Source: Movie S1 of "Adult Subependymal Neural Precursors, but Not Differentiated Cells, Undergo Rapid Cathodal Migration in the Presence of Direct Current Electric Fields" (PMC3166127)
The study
The authors grow neural precursor cells (NPCs) from the subependyma, the region lining the lateral ventricles of the adult CD1 mouse forebrain, as neurospheres. They plate these in glass chambers, apply a direct current electric field, and track single cells by time-lapse imaging, comparing culture and field conditions.

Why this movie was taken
It shows undifferentiated NPCs with the field applied. Neurospheres sat for 17 hours on poly-L-lysine and Matrigel with EGF, bFGF and heparin, which keep them undifferentiated, then were exposed to 250 mV/mm. No fluorescent marker is described for the live imaging; the view is a single greyscale panel. The printed label reads "EF On (250mV/mm)"; the red plus (left) and minus (right) mark the field's polarity, anode and cathode. Images were taken once per minute, with a 5× view stated for the assay; recordings lasted 2.5–8 hours, and 1 s of video is 15 min real time. No scale bar or clock is visible.

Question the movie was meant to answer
What do undifferentiated NPCs do while the field is on: do they move, and if so, how and where?

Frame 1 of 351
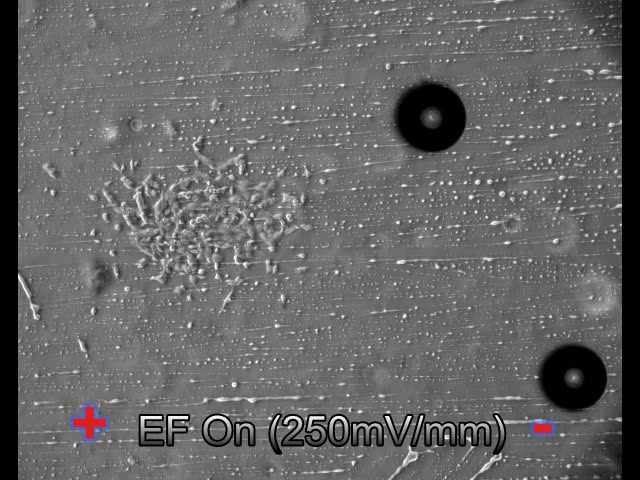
Neural precursor cells from one neurosphere have attached to the Matrigel and poly-L-lysine and flattened into a loose, mostly single-layered colony. A neurosphere is a clonal or aggregated ball of stem cells and their progenitors; here EGF and bFGF, with heparin supporting FGF signalling, hold them undifferentiated. In the adult forebrain, the progeny of subependymal precursors migrate to the olfactory bulb, so motility is part of this lineage's repertoire. The experiment asks whether a 250 mV/mm field can start or steer that motility. In other cell types, such fields are thought to redistribute charged membrane proteins or alter ion flux, biasing receptor and PI3K signalling, and hence actin protrusion, to one side of the cell.

At this moment the colony shows no clear commitment to either electrode. Its core is still crowded with overlapping short, spindle-shaped cells, while single cells and small groups have loosened from several edges, including the anode side, as expected from undirected spreading during the 17 hours before the field. Many edge cells lie oblique or perpendicular to the field axis. The beaded streaks are probably matrix, running roughly parallel to the field, so contact guidance could also favour that axis, though it would not by itself choose the cathode or the anode.

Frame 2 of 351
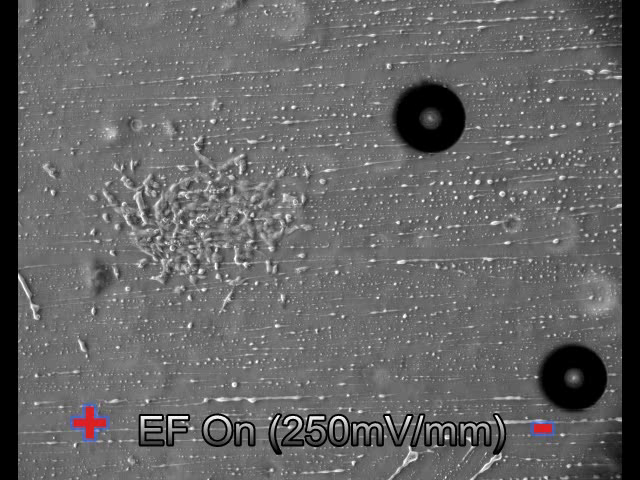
The precursors have not yet moved as a population. The colony outline, the detached cells on the anode side and the blunt cathode-side projections keep their positions and orientations over what is probably a minute or less. Inside the crowded core, a few small rounded, refractile profiles look slightly rearranged, which could be cells jostling or ruffling over one another, but the change is too small to separate from focus or frame-to-frame variation and shows no preference for either electrode.

This stillness fits the mechanism. The field reaches the cells almost instantly, but in other electrotactic cells it takes minutes or longer for membrane proteins to redistribute, signalling to become asymmetric, and actin and adhesions to rebuild into a directed front. At typical crawling speeds, a cell would also cover only a small part of its length in this time. The frame therefore serves as a baseline and cannot count for or against a response.

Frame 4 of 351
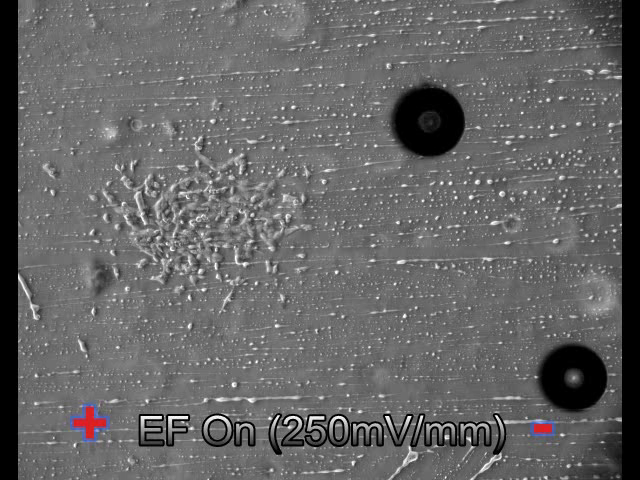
A few precursors have begun to edge toward the cathode, although the population as a whole has not. The small rounded cell just beyond the cathode-facing edge and the projecting cell above the colony have each shifted by a small fraction of a cell body past matrix beads that stay fixed. The blunt cathode-facing projection and most detached cells on the anode side have not measurably moved. In the crowded core, a few rounded, refractile profiles shift a little, which could be membrane ruffling or cells jostling their neighbours, without a shared direction.

The round dark object that shifted is probably an air bubble, so its movement says nothing about the cells' response. The matrix stays put around it, which argues against stage drift mimicking migration.

With probably only a few minutes recorded, a response in some cells would be early but not implausible: fibroblasts protrude toward the cathode within minutes through potassium-channel activity, before receptor asymmetry peaks (PMC11980103). Two small shifts cannot yet be told from spontaneous motion.

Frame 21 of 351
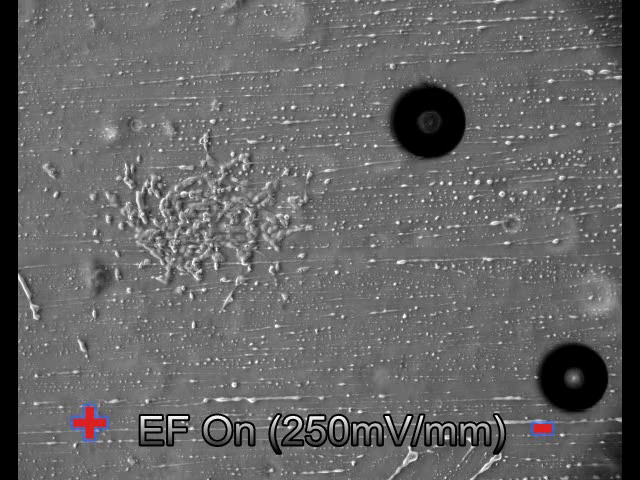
The precursors have begun to move as a population, and the shared direction is toward the cathode. Isolated cells on the anode flank and below the colony, the projecting cell at its upper edge and the small free cell beyond the cathode-facing rim have mostly shifted by about a quarter to half a cell body, past fixed matrix beads. The shift builds gradually over about 17 minutes, if each frame is one minute, and is already under way in several of these cells within the first five. That is quick for a response that waits on receptor redistribution: in fibroblasts, EGF receptor asymmetry peaks only after 30 to 40 minutes, while a faster ion-channel-dependent response precedes it (PMC11980103).

The response is uneven. The blunt cathode-facing tip has barely advanced, and a few isolated cells have not moved. The anode flank closing in on a nearly stationary tip could partly be colony contraction, with rear cells releasing adhesions before front cells gain ground. Contraction cannot explain the free cell ahead of the rim, which moves away from the colony, so steering is probably already acting. Inside the core, cells look more sharply outlined, with gaps opening between them, probably as they shorten and loosen contacts with neighbours.

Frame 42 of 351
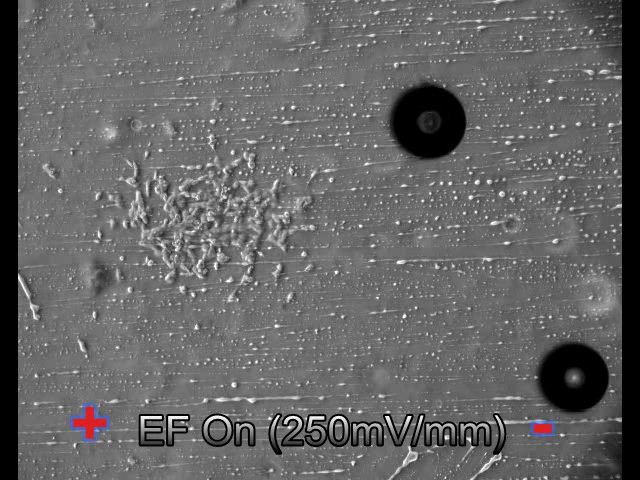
The precursors are now migrating toward the cathode as individuals, not just as a contracting colony. The projecting cell above the colony has moved roughly a cell-body length that way in about 21 minutes, and separated cells below it and on the anode flank have shifted in the same direction past fixed matrix streaks. Contraction would pull cells toward the colony centre, so the cathode-ward shift of cells with no visible contact to it favours steering by the field.

The cathode-facing edge has advanced only slightly, so the colony is still compacting somewhat along the field axis. Within the core, cells stand out more separately and look shorter, probably because they are weakening contacts and remodelling adhesions. The spindle-shaped cell below the colony has shortened its long process while shifting cathode-ward, consistent with rear retraction coupled to forward movement.

A few distant cells on the anode side remain in place, so responsiveness is not uniform; these may be more firmly attached, unhealthy or in a different state.

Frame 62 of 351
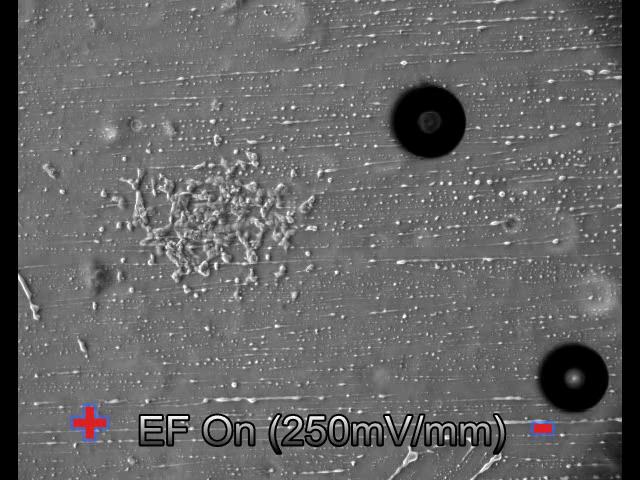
The precursors keep crawling toward the cathode, slowly and cell by cell. Over these roughly 20 minutes the detached cell above the colony, several below it and small cells on the anode flank each shift by around half a cell body or less past fixed matrix beads. Cells on opposite sides share this direction, which again favours steering over simple contraction.

The cathode-facing rim still gains little ground, so cells behind are closing on it. Some lower cells also drift slightly inward, so compaction probably contributes. One cell just off the upper cathode-facing rim has become compact, leaving only a faint thread running back toward a rim cell, probably a thinning retraction fibre or a last contact. Many core cells look shorter, with clearer gaps between clusters. This probably reflects actomyosin contraction and adhesion turnover as cells give up their earlier spread shapes. Lingering cell–cell contacts may be what holds the rim back.

The distant anode-side cells, including the long spindle-shaped one, remain in place.

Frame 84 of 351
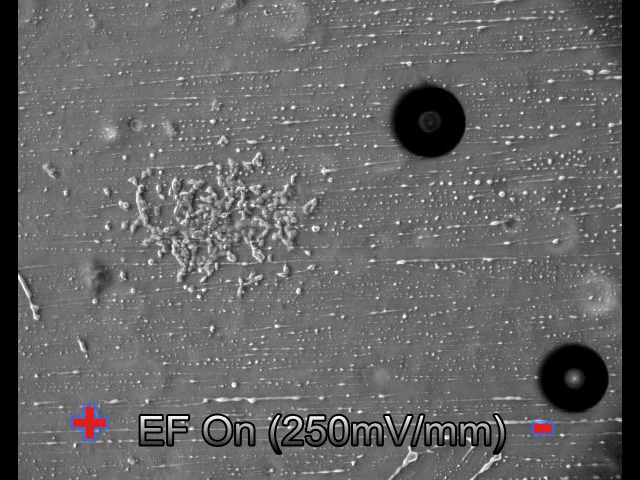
The precursors' cathode-ward migration now includes the leading side of the colony, which weakens the case for contraction as the main cause. Over about 22 minutes, small cells just beyond the cathode-facing rim advance roughly half a cell body past fixed matrix beads, and cells above and below the colony move a similar distance the same way. The compact cell ahead of the upper rim, which had trailed a thin thread back to a rim cell, breaks this link and is now isolated, farther toward the cathode. It moves away from the colony, the opposite of what contraction would produce. A small rounded cell beside it barely moves, so neighbours do not respond equally.

At the anode-facing rear, the forked strand draws in one arm and its cells shift only slightly. This suggests that adhesion release at the back and lingering cell–cell contacts still limit some cells. The core resolves further into short, separate bodies, while a pair of cells below the colony extends small branched processes, so protrusion continues alongside rounding. Probably the field biases where protrusions stabilise, with actomyosin pulling the rear after them. The long, spindle-shaped cells on the anode side remain in place.

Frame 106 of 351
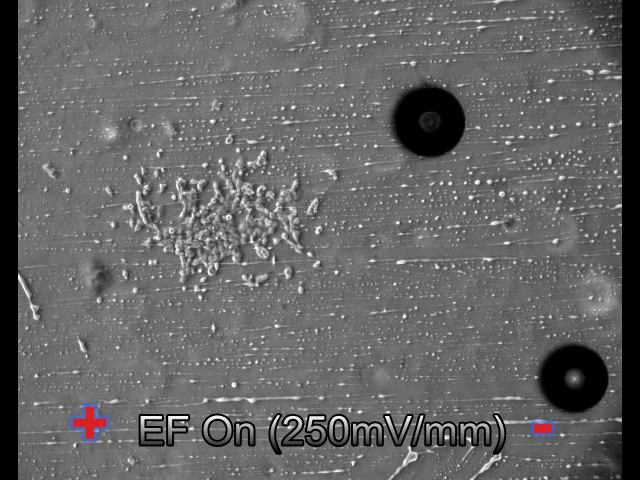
The precursors keep moving toward the cathode, and cells changing shape in different ways still share that direction. Over about 22 minutes the isolated cell above the colony and several on the anode flank each advance roughly half a cell body or more past fixed matrix beads, while small cells beyond the cathode-facing rim gain about a third. The angular cell far ahead advances most of a cell body, sliding off a matrix streak until it touches the small rounded cell in front of it. The two now form one joined outline beyond the reach of colony contraction, so new contacts form during migration as well as break.

The isolated upper cell pulls in its irregular processes and becomes a compact ring while still advancing, so it does not need a long, stable leading process. The branched pair below also shortens its side arms and lies closer to the field axis. Probably off-axis protrusions fail to stabilise and are withdrawn.

At the lower cathode-facing rim, a strand of cells reaches outward, so the front is now gaining ground. The curved anode-side strand breaks up at its upper end but otherwise barely advances, suggesting that cell–cell contacts or strong adhesion still restrain it.

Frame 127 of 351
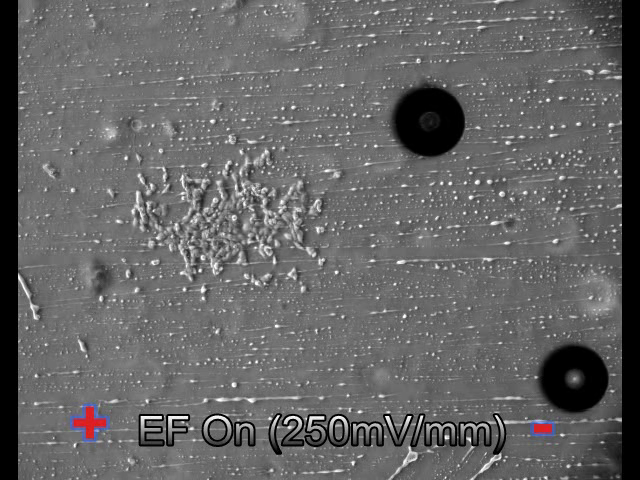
The precursors are now moving as a population, with colony and separate cells travelling toward the cathode together. Over about 21 minutes a rounded cell in the core and clusters along the upper and lower margins shift by up to roughly a cell body past fixed matrix beads. The cathode-facing cells advance at least as far as the anode flank, so the colony no longer shortens along the field axis and contraction cannot explain this interval.

At the lower cathode-facing rim, the strand lengthens and meets the small cell ahead of it. One cell below the colony spreads into a triangle while advancing, and the branched pair also moves forward. Such shape changes fit active crawling better than passive drift in electro-osmotic flow, though small rounded bodies alone could not exclude drift. The curved anode-side strand lags, apart from loosening and local rearrangement, probably because its adhesions or cell–cell contacts release slowly.

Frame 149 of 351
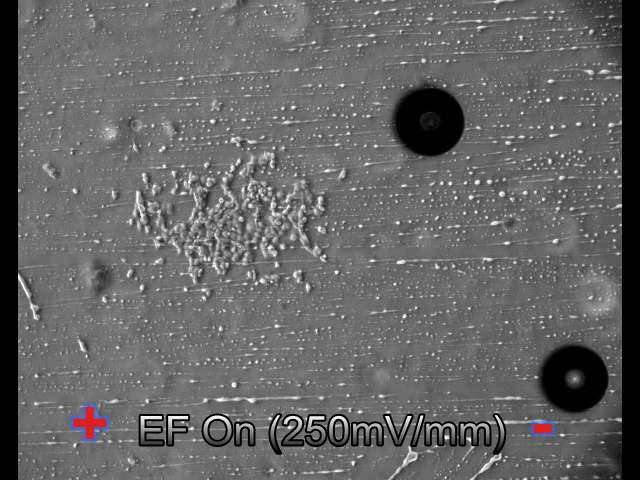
The precursors keep migrating toward the cathode at a steady, slow pace, remodelling their shapes as they go. Over about 22 minutes the isolated cells above and below the colony, and the small ones trailing on the anode side, each advance by around half a cell body past fixed matrix beads.

The cell above the colony opens from its compact ring into a longer form pointing cathode-ward, although an adjacent matrix streak may exaggerate its length. The triangular cell below does the reverse, rounding up while still advancing. Directional bias therefore survives cycles of spreading and retraction, probably because the field keeps biasing where new protrusions form. The small body far ahead, probably the two cells that met there, also changes outline as it advances by about half a cell body or a little more, which strengthens the case that it consists of living, crawling cells.

Core cells look rounder and more distinct, probably from weaker adhesion or greater cortical tension. The lower cathode-facing strand gains a little ground, but the curved anode-side strand hardly moves, so local restraint persists.

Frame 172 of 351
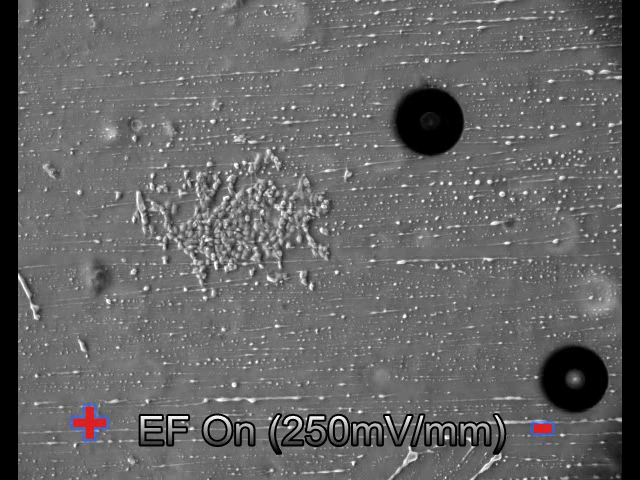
The precursors keep advancing toward the cathode, while the core reorganises into a more continuous sheet. Over about 23 minutes, separate cells above and below the colony, small trailing cells on the anode side and the cathode-facing rim each gain roughly half to one cell body past fixed matrix beads. The small body far ahead also advances as it changes from compact to spiky, further evidence of active protrusion.

In the core, rounded bodies become a flatter cobblestone, and gaps toward the upper cluster narrow. Rear cells probably catch up and spread into free space, regaining contact with neighbours. This weakens my earlier suggestion that core cells are steadily losing contacts; they more likely exchange neighbours while moving.

The lower cathode-facing strand thickens and shortens with little gain at its tip, as if following cells are drawing in behind it. The curved anode-side strand still barely moves, so local anchorage continues to oppose the field's bias.

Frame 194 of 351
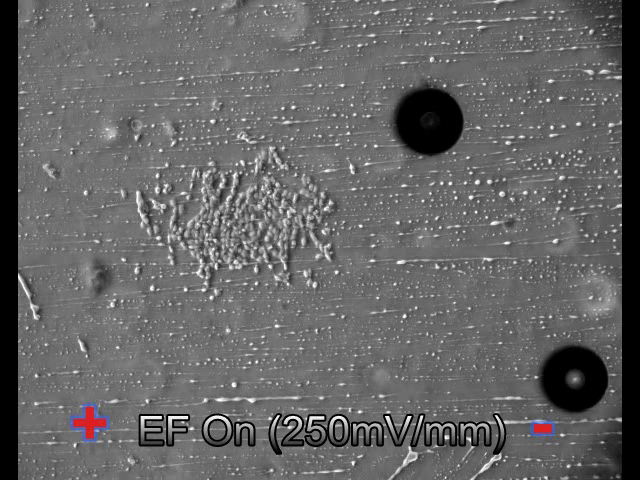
The precursors keep migrating toward the cathode, and the colony is now pulling away from its anchored rear. Over about 22 minutes, separated cells below the colony and trailing cells on the anode side mostly gain roughly half a cell body past fixed matrix beads, while the cell above, now against a matrix streak, gains less. The small body far ahead also advances, but obliquely, so the field biases its path without fixing every step.

The colony's anode-facing margin shifts by about a cell body while the curved strand behind it stays put, widening the gap between them. Rear cells have probably broken contact with the strand rather than dragging it along, which suggests that its attachment to the substrate is stronger than those contacts. The cathode-facing rim gains less ground, so some compaction has returned.

Many core cells now look longer across the field than along it. In other cell types, fields can orient cells perpendicular to their axis, but crowding from behind could do the same here, and the relief-shaded optics exaggerate edges lying this way: unexposed precursors in a companion movie show much of the same bias. The branched pair below meets a strand reaching down from the colony, so contacts form as well as break.

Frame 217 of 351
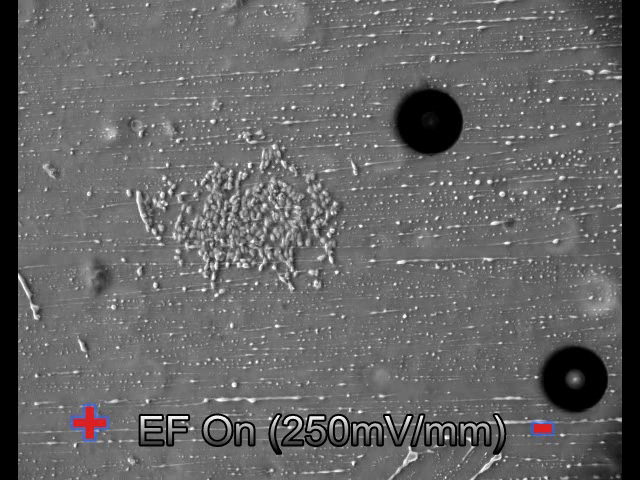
The precursors keep migrating toward the cathode, with front and rear now roughly matched. Over about 23 minutes, both colony margins, the separated cells above and below and the small trailing cells each gain around half to one cell body past fixed matrix beads. The compaction in my last note has therefore eased, leaving mostly translocation.

Cells are also exchanging neighbours as they travel. The looped chains at the upper anode-side margin shorten into a cobblestone cluster, while gaps widen between the core and the band of cells at the cathode-facing rim. Front cells are probably loosening from those behind as rear cells close up, so the colony behaves more like a crowd of individually steered cells than a tightly coupled sheet.

The body far ahead gains little ground but becomes a slender form lying mostly across the field, so cell shape is a poor guide to travel direction. The curved anode-side strand stays anchored, although a branched cell beside it draws in its processes, and the distant spindle-shaped cells remain in place.

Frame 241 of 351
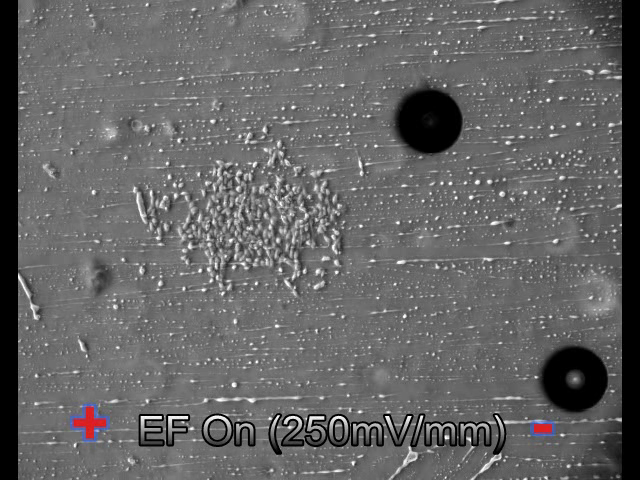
The precursors continue toward the cathode, and some are now escaping the anchored strand at the rear. Over about 24 minutes both colony margins, the trailing cells and the body far ahead gain roughly half to one cell body past fixed matrix beads, so the field's bias shows no sign of fading.

At the curved strand, short cells peel off the lower part and fan cathode-ward, while a smooth, rod-like upper piece stays put. My earlier notes treated the strand as uniformly restrained; more likely, motile precursors were attached to one immobile element, perhaps a strongly adherent cell or a fibre, and left as their contacts released.

The cluster above the colony also splits into separate bodies. In the core, cells stand out more distinctly, yet the gap behind the cathode-facing band partly fills. Following cells have probably moved into it, so that gap did not mark lasting detachment of the front. Neighbours come and go while direction persists, as expected if each cell reads the field itself.

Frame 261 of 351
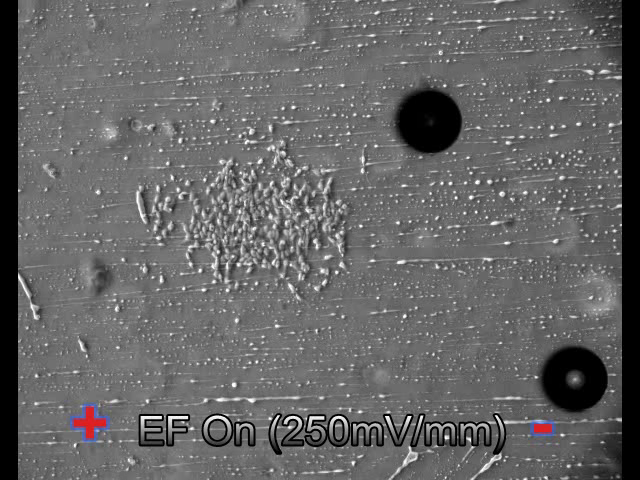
The precursors keep moving toward the cathode while the core loosens, so cells gain room without losing direction. Over about 20 minutes both colony margins advance roughly half a cell body past fixed matrix beads, while the body far ahead and the small trailing cells gain less. Front and rear stay matched, so this is still translocation rather than contraction.

At the rear, the short cells beside the immobile rod draw away and leave a clear gap, which supports the idea that they were only attached to it.

Within the colony, gaps widen between short chains of cells, many lying across the field, and a hooked chain forms at the lower anode-facing margin. Contacts probably persist along these chains while loosening between them. The body far ahead also lies across the field, as a spindle with a fine process and a rounded body at its other end. It has no crowding neighbours, but it is probably two joined cells, so its line shows how they are arranged as much as any alignment to the field. A field effect on orientation is possible, though relief shading also sharpens edges in this direction and many core cells still point other ways.

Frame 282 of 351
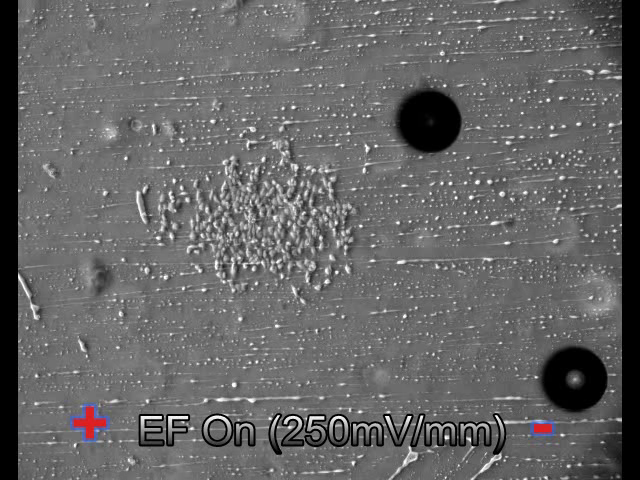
The precursors keep translocating toward the cathode at about the same pace, with no sign that they are adapting to the field. Over about 21 minutes both colony margins gain somewhat under a cell body past fixed matrix beads. The short cells that left the immobile rod at the rear keep a similar distance behind the colony, so once released they travel as well as the rest.

Many cells within the colony become short, separate ovals, and the hooked chain at the lower anode-facing margin curls into a compact loop. The chains in my last note were therefore probably transient contacts. A matrix streak beneath the lower colony stays in place as cells pass over it, so they crawl across their substrate rather than dragging it.

The body far ahead draws out into two swellings, the upper one angular, joined by a thin neck. The upper swelling advances about half a cell body and the lower one less, so they are moving apart. They are most likely the two cells that met there earlier, now separating as they advance unequally. One cell stretched between competing protrusions, or the end of a division, cannot be excluded without a nuclear marker.

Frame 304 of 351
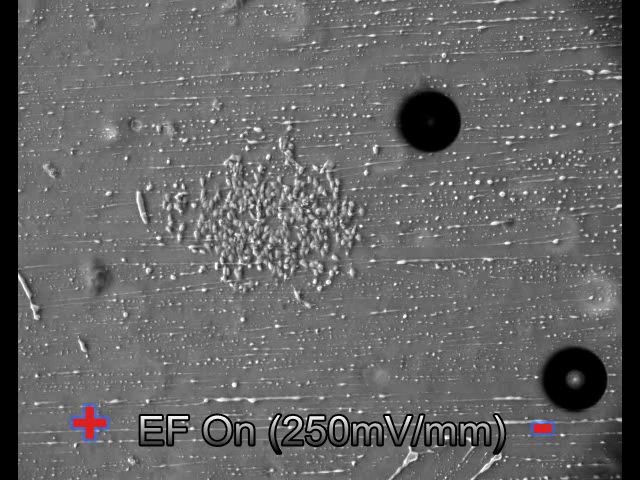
The precursors are still migrating toward the cathode. Over about 22 minutes both colony margins and the freed cells at the rear gain roughly half to one cell body past fixed matrix beads, and the gap behind those rear cells widens at the immobile rod.

Far ahead, the two swellings separate completely. Their connecting thread thins and disappears; the upper cell shortens into a compact oval and moves most of a cell body toward the cathode, while the lower one stays nearly in place as a separate rounded body. Two cells that had met have therefore most likely parted, their contact yielding because they advanced at different speeds. A late division would also leave two bodies, but the earlier meeting of two cells makes that less likely.

Gaps open in the upper core while the cluster above the colony draws out into an oblique chain still joined to the margin. Lingering contacts probably stretch as neighbours advance unequally, so a shared bias does not mean equal speed.

At the lower cathode-facing margin, an elongated cell rounds into a bright ring. This could be mitotic rounding, plausible in EGF and bFGF, or temporary loss of adhesion; no daughters are visible.

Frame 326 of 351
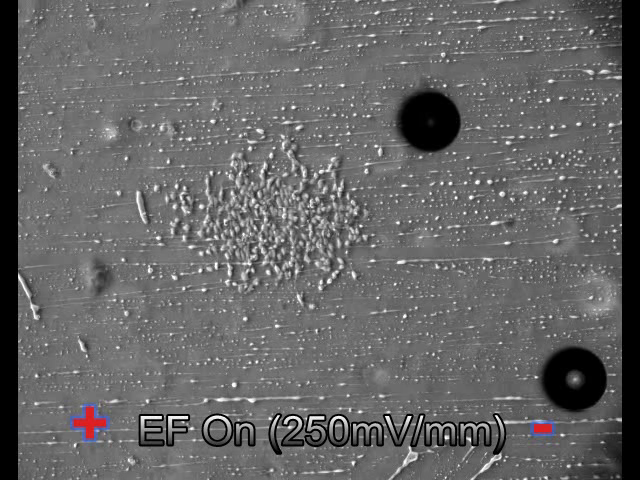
The precursors keep crawling toward the cathode with little sign of slowing. Over about 22 minutes both colony margins and the freed rear cells gain roughly half to one cell body past fixed matrix beads, and the gap behind the rear cells widens at the immobile rod. Far ahead, the leading cell of the separated pair gains around half a cell body while its former partner stays rounded and hardly moves, so the distance between them grows.

Progress is unequal along cell chains. The oblique chain at the top draws out because its outer end barely advances while its base moves with the colony, so lingering contacts are probably being stretched, with the outer cells perhaps better anchored. The core meanwhile fills its upper gap with a more even cobblestone as neighbours rearrange.

At the lower cathode-facing margin, the rounded cells hardly advance and form the trailing end of a curved chain as nearby cells move on. Rounding has probably cost them traction, as it may have for the body left behind far ahead. This would be hard to explain if fluid flow simply carried the cells along. Mitosis remains possible, but I see no clear daughters.

